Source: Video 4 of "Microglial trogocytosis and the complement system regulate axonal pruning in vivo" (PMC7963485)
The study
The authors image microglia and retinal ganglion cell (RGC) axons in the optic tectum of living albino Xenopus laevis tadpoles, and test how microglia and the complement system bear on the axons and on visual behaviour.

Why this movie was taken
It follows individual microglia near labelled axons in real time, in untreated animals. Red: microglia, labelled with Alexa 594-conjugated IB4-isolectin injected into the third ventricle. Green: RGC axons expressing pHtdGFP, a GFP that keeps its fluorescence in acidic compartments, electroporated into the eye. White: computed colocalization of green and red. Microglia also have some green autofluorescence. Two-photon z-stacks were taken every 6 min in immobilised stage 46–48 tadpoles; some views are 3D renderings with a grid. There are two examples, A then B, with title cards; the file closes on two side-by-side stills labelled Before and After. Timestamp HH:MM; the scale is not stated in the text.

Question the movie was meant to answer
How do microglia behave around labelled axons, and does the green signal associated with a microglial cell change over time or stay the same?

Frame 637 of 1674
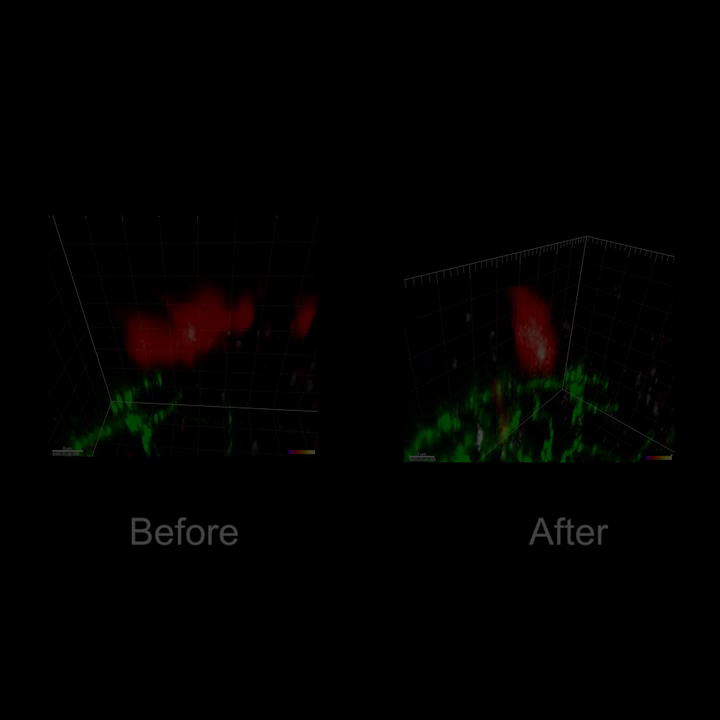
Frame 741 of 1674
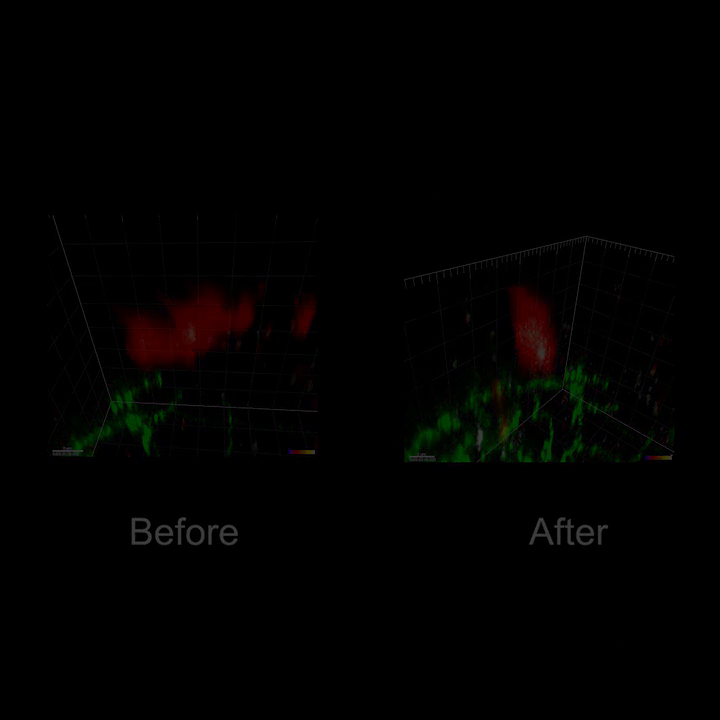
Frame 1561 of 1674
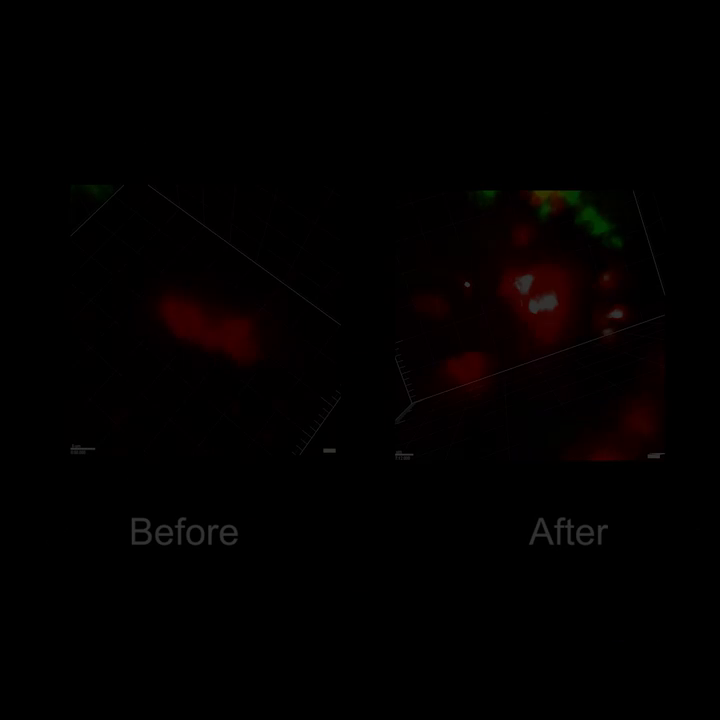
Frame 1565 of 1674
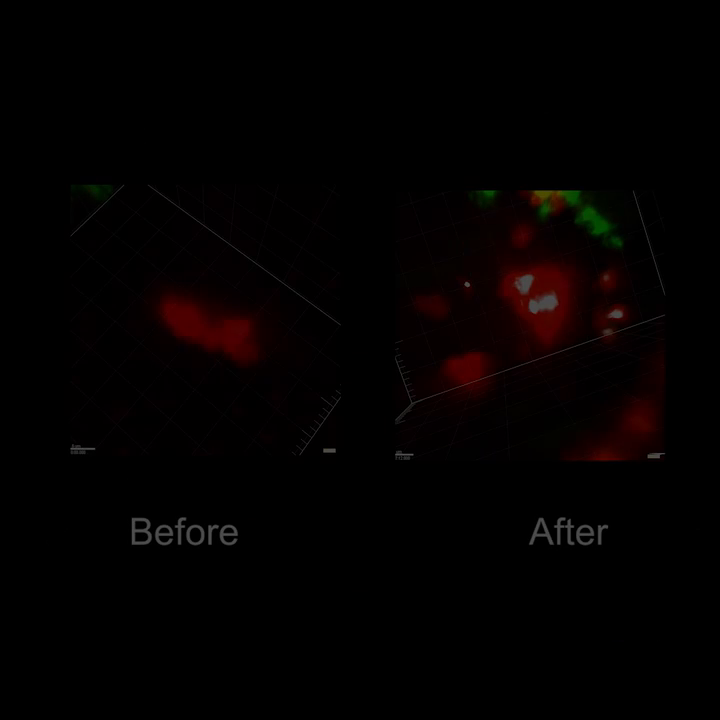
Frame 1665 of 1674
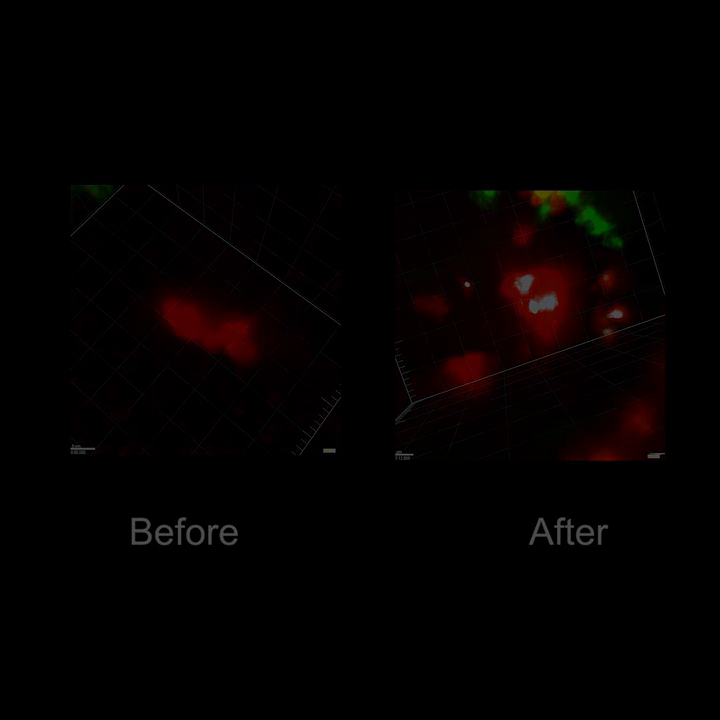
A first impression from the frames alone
Axon-marker patch grows as the microglial cell pulls away and travels with it. The notes record a small internal patch through 5:30, a much larger one at 5:36 as the cell detaches, and two patches in a cell clear of the axon at 7:12. The After still (frame 1617) shows the two clumps well inside the body, while the Before cell has none. Simple apposition should fade on separation, so signal that moves with the cell favours uptake. The timing raises the possibility that crawling away supplies the force that tears a piece free. Cargo taken earlier and gathered at departure, or a body rotated into a better view, would look the same.

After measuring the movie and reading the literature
Microglia leaves axon carrying its green label
In one cell in a living tadpole brain, a microglia that touched a nerve fibre for hours left with fibre-coloured spots inside its outline, but smaller spots were already there 54 minutes earlier, so the movie does not show that leaving tore a piece off.

The needed tests (raw green inside the cell with axon excluded, matched loss from the branch, and an axon-free control) could not be run here. What follows concerns one cell, in one of the two examples in this movie.

A microglia sits against a side branch of a labelled retinal axon for more than four hours, then leaves. The first reader saw white overlap signal grow as it pulled away and travel with it. The travelling is seen: branch overlap is zero from 5:42, while white remains in the cell outline at 17 of 17 time points from 5:36 to 7:12; the Before still has none. A new axon twig with a white tip near the cell at 6:48 makes full separation uncertain.

The growing needs correction. A small patch is present at 9 of 9 time points from 4:42 to 5:30, during contact, reaching 9.7 µm² at 5:06. It steps from 5.6 to 25.3 µm² at 5:36, when the branch still carries overlap. It then wanders between 5.7 and 26.7; 2 of 17 later values fall below the 5:06 value. The body changes from round to elongated at the step, which could gather or expose cargo. Noise rises at some time points and speckle then covers neighbours. Zoom alone does not change the patch fraction; a large rotation was not tested.

Origin is not settled by the movie. At time zero four white clumps already lie away from the axon. The authors' stack measurement of this cell is stronger: near baseline before contact, high after about 279 min, threefold in the text. Evidence against also lies in that heatmap. Of two cells with contact bars, the second rises only while touching and then returns to baseline. Three of twelve non-contact cells also drift up late, less strongly. These are colour readings by eye. During contact axon is counted, so no published trace dates uptake.

Figure 2E shows this patch being carried off, so the main event is the paper's own result. I put uptake during contact at about 65%. Axonal origin, enclosure and one continuous cargo are inferred. A tearing force from departure is untested; the earlier patch speaks against it (about 10-12%). Nibbling by microglia in mouse slices and by macrophages is known, the latter soon after contact. Videos 1 and 3 cannot test the point, and 4A shows no clean departure. What is left as new is a timing detail in one cell.

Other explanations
1. Departure tears a piece free. For: 5.6 to 25.3 µm² between consecutive 6-min stacks, at last contact. Against: patch present 54 min earlier and 9.7 µm² at 5:06; no tether or stretched branch seen; post-contact plateau. Branch loss and force untested. About 12%.
2. Earlier cargo gathered or brought into view as the body changes shape (concerns the step, not the source). For: round-to-elongated change in the same step; fourfold wandering later without contact. Against: a large rotation was not tested; does not explain absence at 0:00. About 55% for the step.
3. Display or colocalization thresholding as the whole cause. For: saturation, changing noise, speckle on unrelated cells. Against: patch area does not follow the background measure (Spearman -0.11, p=0.55), but that test is weak (fringe contamination, some misplaced boxes). About 15%.
4. Autofluorescent or previously loaded compartments. For: at 0:00 4 white clumps lie 0.9-2.8 scale-bar lengths from the axon in projection (frame 892); paper reports green without labelled axons; 3 of 12 non-contact cells drift up. Against: this cell starts without a clump and its raw green rises about threefold. About 20%.
5. Simple apposition. For: cell 2 of the heatmap behaves this way. Against for this cell: 17 of 17 time points retain signal. About 5%.
Percentages overlap: 2 and 3 concern size, 1, 4 and 5 concern source or mechanism.

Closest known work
Nearest: PMC7963485 (opened), the same cell and event; retained green reported, not its timing relative to leaving. Left over as new: only a timing detail in n=1 cell.
PMC5964317, Weinhard 2018 (opened, passages): mouse hippocampus, ~250 nm presynaptic pieces that appear to sink into microglia without phagocytic cups; slice culture and EM; far smaller pieces; nothing found on departure.
PMC3022012, macrophage trogocytosis of rituximab-coated B cells (opened, passages; abstract): transfer in submicron puncta shortly after contact, surface intermediates before internalization; antibody-driven culture.
Not opened, abstract only: PMC9837165 (macaque retina), PMC11838726 (target tension), PMC7367682 (autofluorescent microglia).

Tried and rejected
Automatic tracking failed when cells touched; its 4:06 value includes branch pixels. Hand boxes missed the body at several early points and were redone. Sub-threshold in-cell green rises with time (Spearman 0.57, p=0.0007) but uses those misplaced boxes, so it is not evidence. Rotation control after frame 1441 spoilt by merging. Branch loss not measurable: green saturated and foreshortened. At 6:48 a white dot sits at the tip of a new axon twig near the cell, so complete separation throughout is uncertain; one occurrence.

